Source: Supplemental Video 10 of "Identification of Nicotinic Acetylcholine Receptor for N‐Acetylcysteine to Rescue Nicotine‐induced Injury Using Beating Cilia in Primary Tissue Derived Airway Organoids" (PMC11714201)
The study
The authors grow airway organoids from surgically resected human bronchial tissue. The organoids are "apical-out", with motile cilia on the outer surface. They are exposed to cigarette smoke, cigarette condensate or purified nicotine, with or without NAC, and ciliary beating is measured from video.

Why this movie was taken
It compares nicotine alone (top row, "Purified nicotine challenge") with nicotine plus NAC (bottom row, "NAC treatment for nicotine challenge"). The related figure used 5 mM of each. Bright-field, 100x oil objective, no stain or fluorescent marker. Each row has four clips side by side, labelled 0h, 1h, 2h and 3h, so treatment time runs left to right, while playback shows short-term motion within each clip. Recordings are described as 10 s long; playback speed is not stated. The analysis aligns images to the first one, which probably explains tilted panels and black edges. Whether a row follows one organoid throughout is not stated outright. Scale bar 25 µm.

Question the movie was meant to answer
How do ciliary beating and organoid appearance compare between the two treatments over 3 h?

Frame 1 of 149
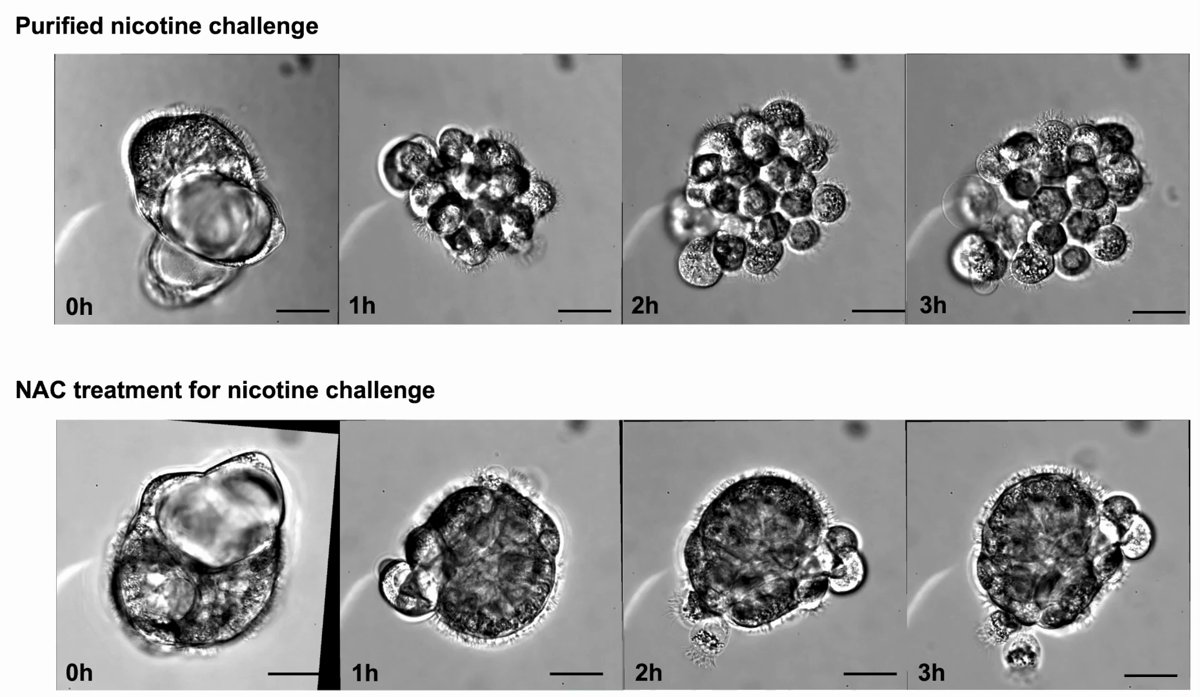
Each organoid is a small closed piece of human airway epithelium turned apical-out, so its multiciliated cells face the medium. Normally, junctions bind the cells into one sheet, and ATP-driven dynein bends the cilia in the beat that moves mucus in the airway. The experiment asks whether nicotine disturbs beating and cohesion, and whether NAC, a thiol antioxidant and glutathione precursor, protects them. NAC is also an acid and nicotine a base, so unless the medium was buffered, a pH effect could contribute.

At 0h both organoids are coherent epithelia with smooth outlines, ciliated borders and large clear, probably fluid-filled cavities. By 1h with nicotine alone, the tissue is a cluster of individually rounded cells, and at 2h and 3h it looks looser, with swollen, granular cells at its edge. This suggests lost cell-cell adhesion, yet many rounded cells still carry cilia. With NAC, the epithelium stays compact under a nearly continuous ciliary fringe through 3h, with only a few cells bulging out or apparently being shed. The large cavities are absent from 1h in both rows, so they either collapsed despite NAC or different organoids were filmed. A still frame shows that cilia are present, but not whether they beat.

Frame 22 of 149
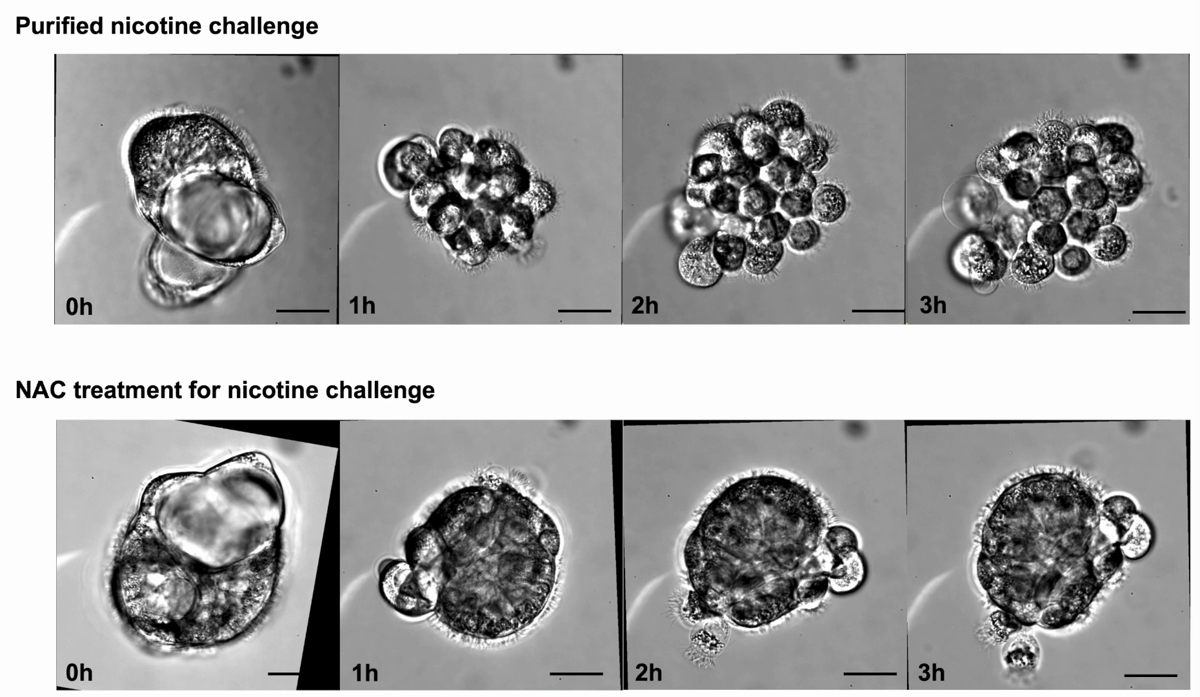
The cilia already separate the two treatments. With NAC, the fringe of the intact epithelium keeps changing pose at 0h and at every treated time, around most of the margin except the smooth bulging cells, so dynein is still cycling there. With nicotine alone, a ciliated arc of the 0h organoid beats in the same way, but at 1h only two patches at the cluster's edge move, at 2h a few tufts twitch faintly, and at 3h every visible tuft holds its pose although single cilia are sharp. The clips update together, so stalled playback does not explain the still cilia. Beat frequency cannot be read from so few images.

The NAC-row organoids also turn slowly, probably driven by these cilia. Alignment holds each one upright, so panel tilt records the rotation removed: about 5° to 10° at 0h, about 2° at 1h and about 1° at 2h and 3h. Passive flow could contribute. The nicotine-only clusters do not turn, but that alone says little: healthy nasal spheroids may spin or stay put while their cilia beat (PMC5364668).

Cell shapes and contacts hold steady within every clip, so the loss of cohesion under nicotine appears between the hourly recordings, not within these seconds.

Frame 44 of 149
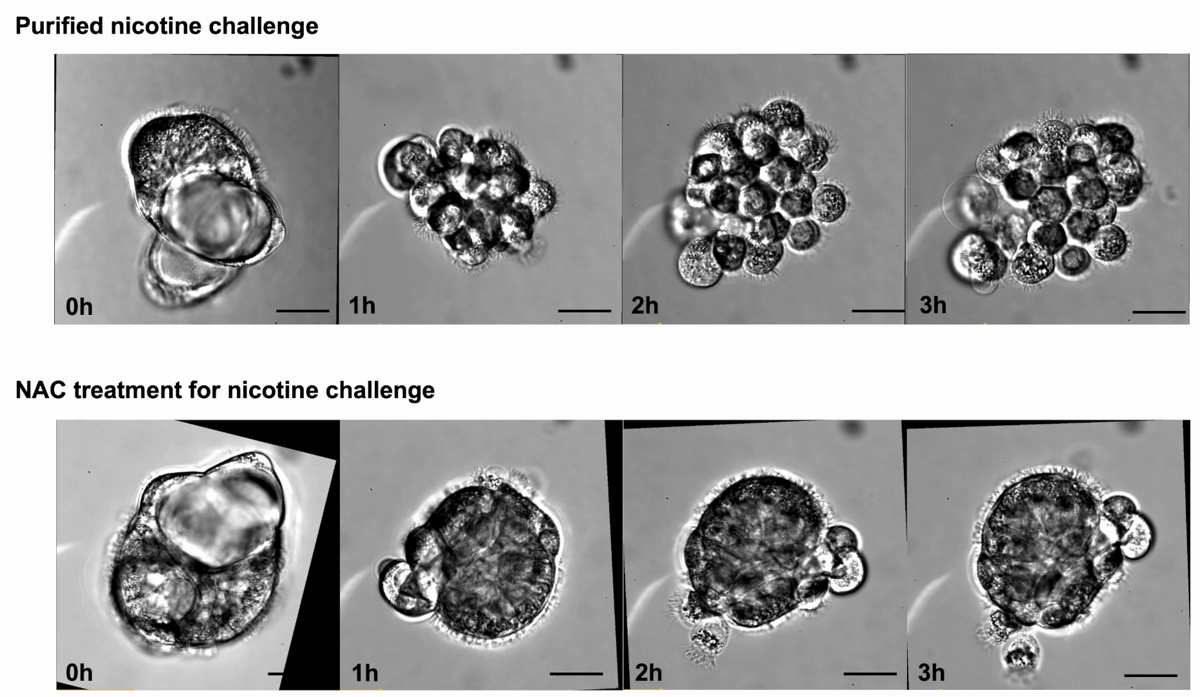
In the nicotine-only cluster at 1h, ciliary arrest goes cell by cell. One patch around a granular cell bulging from the edge and a second patch further round the margin keep beating, while cilia on neighbouring rounded cells stand out clearly and hold their pose. This mixture suggests that each cell loses its drive at its own time, as expected if ATP supply or ionic state fails cell by cell. By 2h only scattered faint movement remains, and at 3h none is visible.

With NAC, the fringe beats along most of the margin at 1h, 2h and 3h. The 0h organoid in that row keeps turning in one direction, its removed tilt rising evenly from about 10° to 14°, which fits sustained torque from cilia with a partly shared polarity better than registration jitter, though a steady current could also turn it. As this is 0h, it mainly describes baseline behaviour.

The 1h to 3h NAC organoids each gain about a degree, all in the opposite sense to 0h. A fixed ciliary pattern can appear to reverse if the organoid is viewed from its other side, so either reorientation or a different organoid could explain this. The rounded cells under nicotine alone keep the same neighbours, so enough contact or surface adhesion remains to hold them together.

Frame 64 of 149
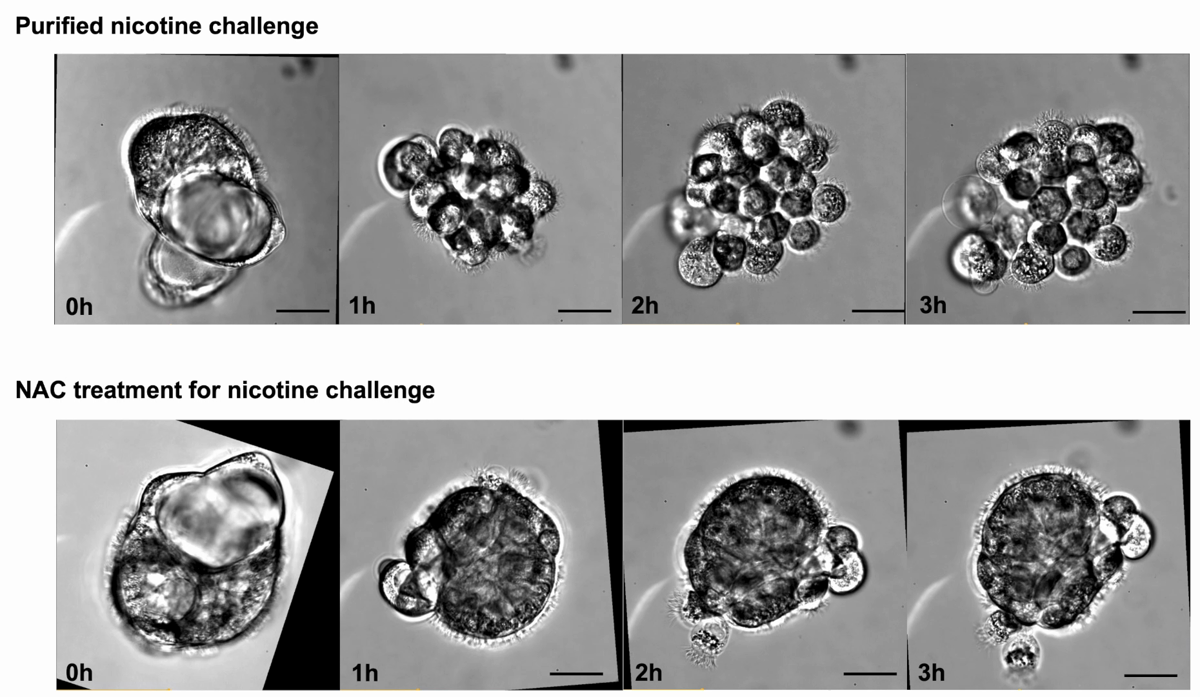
All three treated NAC organoids are turning steadily while their ciliary fringes beat, so cilia probably still generate net torque during nicotine exposure. The removed tilt rises from about 3° to 4.5° at 1h, and by about a degree at 2h and 3h, each in the same direction as before. The 0h organoid turns roughly three to four times as far, from about 14° to 18°. That difference does not show weaker beating during treatment, because turning also depends on size, drag, contact with the dish and how well the cilia share a direction.

Within the NAC organoids, beating follows epithelial integrity. Cilia on the continuous sheet change pose from image to image, whereas those on the rounded granular cells at the 2h and 3h margin move far less. These rounded cells keep their places and are probably still attached or tethered, perhaps as injured cells being extruded.

With nicotine alone, the rounded cells neither rearrange nor disperse. Their two moving patches persist at 1h, while the 2h tufts show only faint movement and the 3h tufts none.

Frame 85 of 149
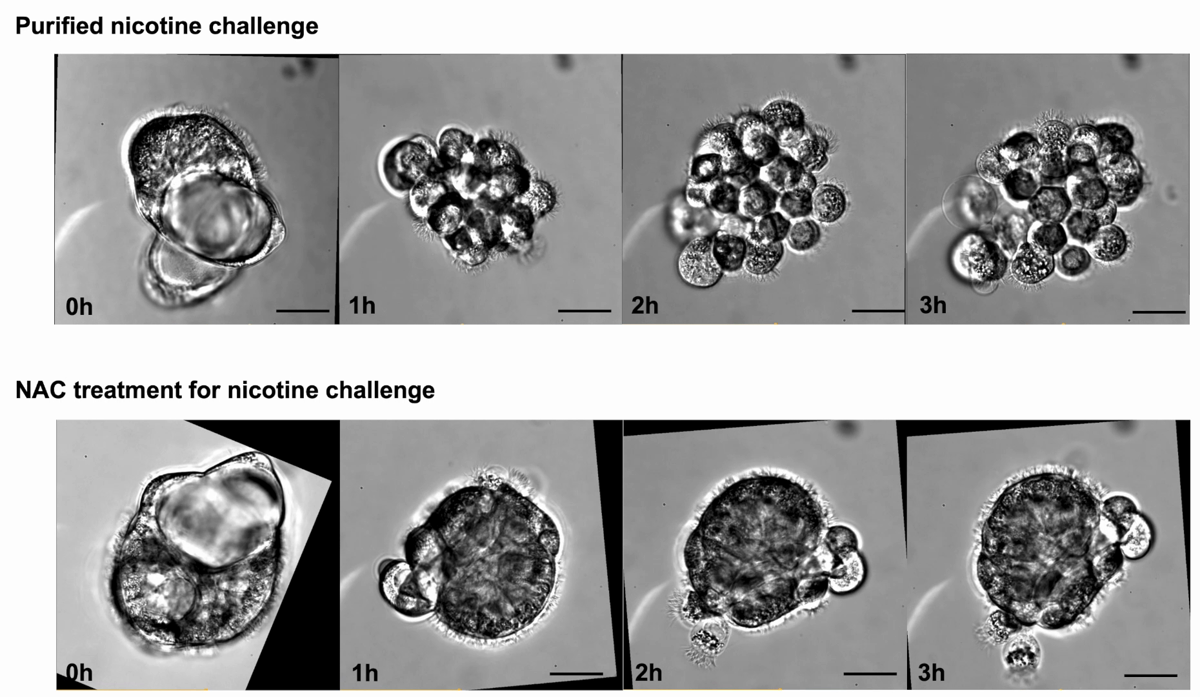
The 0h NAC organoid is still turning at an even pace, its removed tilt rising from about 18° to 22°. At this scale viscosity damps rotation almost at once, so the organoid cannot coast. Even turning therefore means torque is being supplied continuously, most simply by the cilia seen beating at its margin, with a stable shared direction, although a steady current remains possible.

The treated NAC organoids continue the same way, the 1h organoid from about 4.5° to 5° and the 2h and 3h organoids by a little under a degree each, under fringes that beat along most of the margin. The cilia on and beside the small rounded cell at the 1h margin are an exception: they change pose much less than the neighbouring sheet, so that cell's cilia are probably weak or nearly stopped.

With nicotine alone the clusters keep their cell contacts and show no clear net turning. Their cilia add little thrust: movement is confined to the two patches at 1h, is faint at 2h and is not detectable at 3h.

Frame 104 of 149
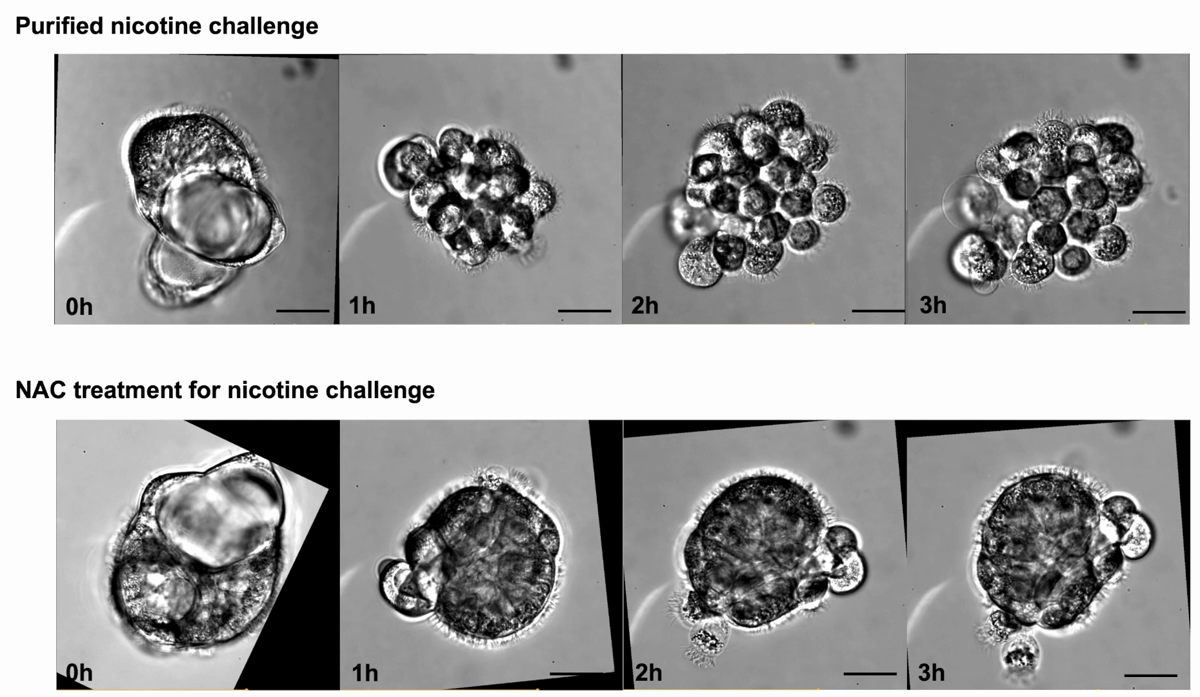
The 0h organoid in the NAC row is still being turned at the same even pace, its removed tilt rising from about 22° to 25-26°. The drive has not faded or changed direction, as expected if planar polarity and anchored basal bodies keep the cilia's stroke directions fixed.

During treatment, the 1h, 2h and 3h NAC organoids each gain roughly half a degree in their unchanged directions, and their fringes go on beating. The ciliated cell hanging at the 2h margin stays within a fraction of a micrometre of its place relative to the epithelium, so it is firmly tethered and its own cilia are not visibly rocking it.

The nicotine-only clusters still do not turn. At 1h, two separate patches beating on rounded cells without a common tissue axis would give little net torque. At 2h and 3h, lost coordination is not enough to explain the stillness, because the cilia themselves have nearly or fully stopped.

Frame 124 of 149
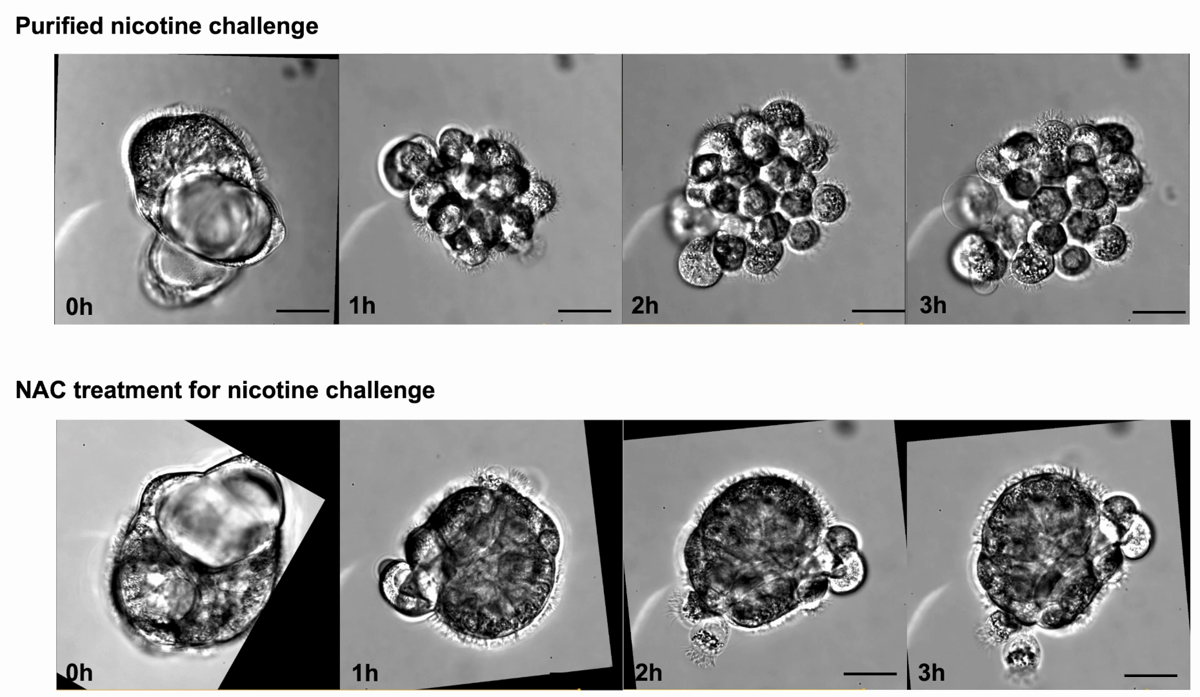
The organoid in the 0h NAC clip is still turning as one rigid piece, its removed tilt rising from about 26° to 29-30° while its folds and cavity keep their arrangement. Its cell junctions are probably passing each ciliated cell's force into the whole sheet, so many tiny strokes add up to one torque. If the 149 frames span the stated 10 s, it turns about 3° per second. Cilia of healthy human nasal spheroids beat at about 9 Hz (PMC5364668), whereas many frames here repeat and only about five new images would appear each second. The movie therefore shows whether cilia move, but not how fast they beat.

With NAC, the 1h, 2h and 3h organoids each gain a little under a degree in their earlier directions, and their fringes keep changing pose. Their attached bulging cells remain.

The nicotine-only clusters show no turning, regrouping or cell loss. Irregular sampling could blur a rhythm, but it is unlikely to make every tuft at 3h look still, so those cilia have most likely stopped or move too little to see. The two 1h patches beat as before.

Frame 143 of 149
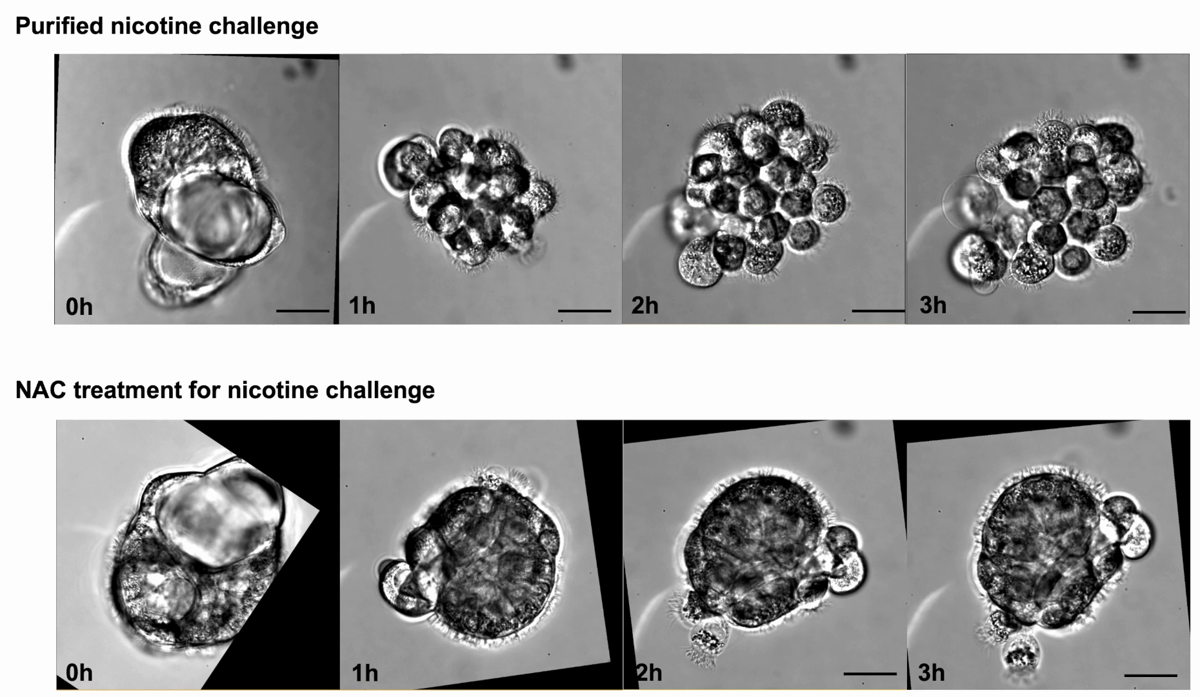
The 0h organoid in the NAC row keeps turning as one intact epithelium at the same pace, its removed tilt rising from about 30° to 34°. With NAC, the 1h organoid reaches about 8°, the 2h organoid about 6.5° and the 3h organoid just over 5°, each in its own constant direction, so ciliary force is probably maintained at all three treated times.

Turning is nevertheless a poor measure of beating. The intact 0h organoid in the nicotine-only row has turned only about 2°, yet the cilia along one arc of it beat vigorously throughout. The nicotine-only clusters must therefore be judged by their cilia: two beating patches at 1h, faint remnants at 2h and none visible at 3h.

Cohesion differs just as clearly. The cells are rounded and separated with nicotine alone, but stay in a compact ciliated sheet with NAC. NAC probably preserves junctions and ciliary drive by limiting oxidative stress, though buffering of nicotine's alkalinity could contribute. Alkalinity alone may not explain the arrest, since raising pH from 7 to 8 speeds isolated mouse tracheal cilia given ATP and cAMP (PMC11312401), although strong alkalinity could still injure the cells.

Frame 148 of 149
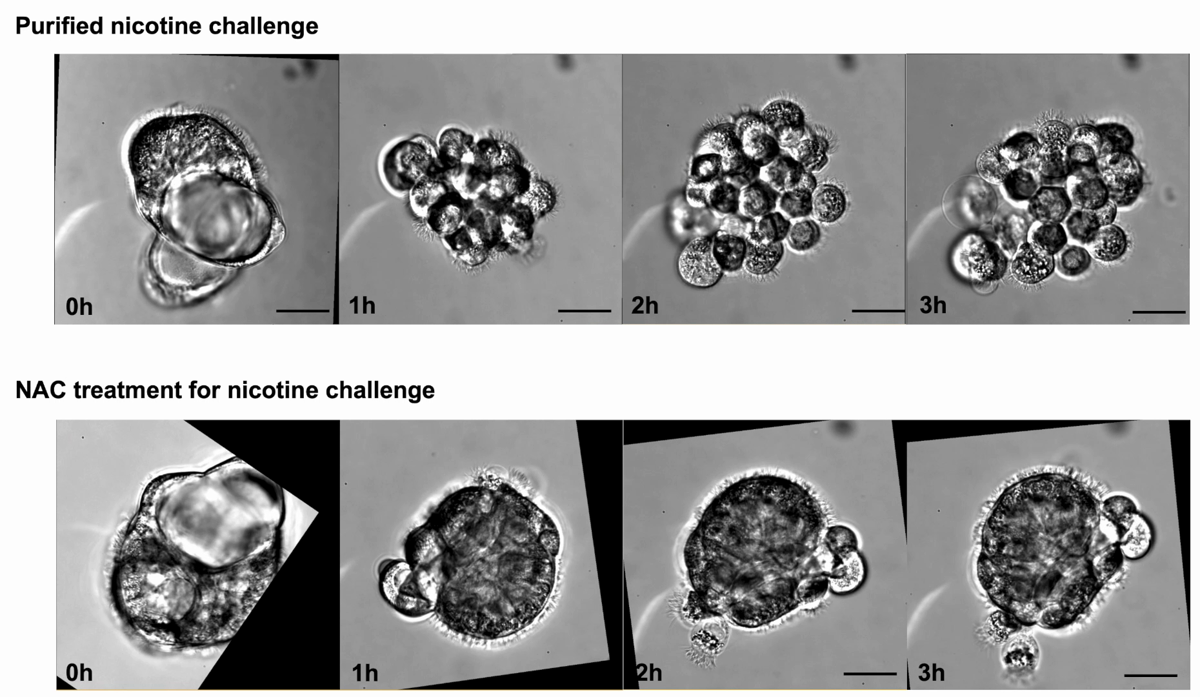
Cilia keep beating to the end wherever they were beating before. Over these last frames the fringes of the NAC organoids still change pose, including at 3h, as do the 0h arc and the two 1h patches with nicotine alone. The 3h nicotine-only tufts again hold still. The 0h organoid in the NAC row gains only about half a degree, to just over 34°, which fits its steady pace over so few images.

The 2h and 3h NAC recordings almost certainly show the same organoid: after a turn of about 20° its bulging cells, folds and hanging ciliated cells coincide. The 1h organoid probably is the same one too, since about half a turn brings its bulging and loosely attached cells roughly to where they sit at 2h, but this match is weaker. Their shared turning direction would then fit one organoid with a stable ciliary polarity, holding its epithelium together with only local bulging.

The 2h and 3h nicotine-only clusters are probably one cluster as well, turned by about 30°. If so, its last faint ciliary movement disappeared between 2h and 3h while the cilia themselves stayed in place.

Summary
Airway organoids here are closed epithelia whose outward-facing multiciliated cells push on the medium. Junctions join the cells so that their ciliary forces add up. At 0h, organoids in both rows are coherent sheets around clear cavities with beating cilia. With nicotine alone, the recordings from 1h onward show clusters of rounded cells, with swollen cells at the edge by 2h and 3h. Their cilia remain in place, but beating is confined to two patches at 1h, is faint at 2h and is not visible at 3h. With NAC, the epithelium stays compact through 3h and its fringe beats around most of the margin, with only local bulging and a few loosely attached ciliated cells, whose cilia move far less.

During playback, the 0h organoid in the NAC row turns steadily, its removed tilt rising from about 5° to 34°, most simply through cilia sharing a beat direction. The NAC organoids at 1h to 3h turn by about 8°, 6.5° and 5°, each in one direction. The nicotine-only clusters show no net turning, and their cells keep their neighbours. NAC probably protects cells from oxidative or pH stress, but the movie tests neither mechanism.

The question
Both appearance and beating differ clearly. With nicotine alone the epithelium is a cluster of rounded cells by 1h, whereas with NAC it remains a compact sheet to 3h. With nicotine alone the visibly moving ciliary area falls from roughly 260 µm² at 0h to 120 at 1h, 10 at 2h and none at 3h. With NAC the fringe moves strongly at 1h, 2h and 3h. These differences hold throughout playback.

Three limits remain. Beat frequency cannot be read, because only about 52 distinct images occur in 149 frames. Only one example is shown per condition and time, without a nicotine-free control, and the 0h and 1h recordings may show different organoids. Turning is a poor measure of beating, since the beating 0h organoid in the nicotine-only row turns only about 2°.

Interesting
1. Cells at the edge of the nicotine-only cluster are swollen and granular at 2h, and at 3h thin, clear, bleb-like spheres, the largest about 25 µm across, border or surround some of them. This could be membrane blebbing during oncotic injury. Confidence is moderate for blebs, low for cell death. Time-lapse imaging with propidium iodide and annexin V would test it, with pH-matched medium separating alkalinity from nicotine itself.

2. With nicotine alone the order appears to be loss of cohesion first (by 1h), then loss of beating (mostly by 2h, visibly complete at 3h), with cilia still present. The two need not be linked: in the authors' adiphenine movie, cilia stop while the epithelium stays compact. Confidence is high that beating is lost while cilia persist, low for the order of failure. Imaging E-cadherin and ATP alongside high-speed recording of single cells between 0h and 1h would test it.

3. Large cavities are absent from 1h in both rows, so NAC may preserve adhesion and beating without preserving the lumen, perhaps because ion transport changes. However, in the authors' NAC-only movie the cavity of the untreated organoid is also much reduced by 9h, so nicotine may not be needed. Confidence is low, since different organoids may have been filmed. Following individual organoids with a luminal dye, alongside untreated and NAC-only controls, would test it.

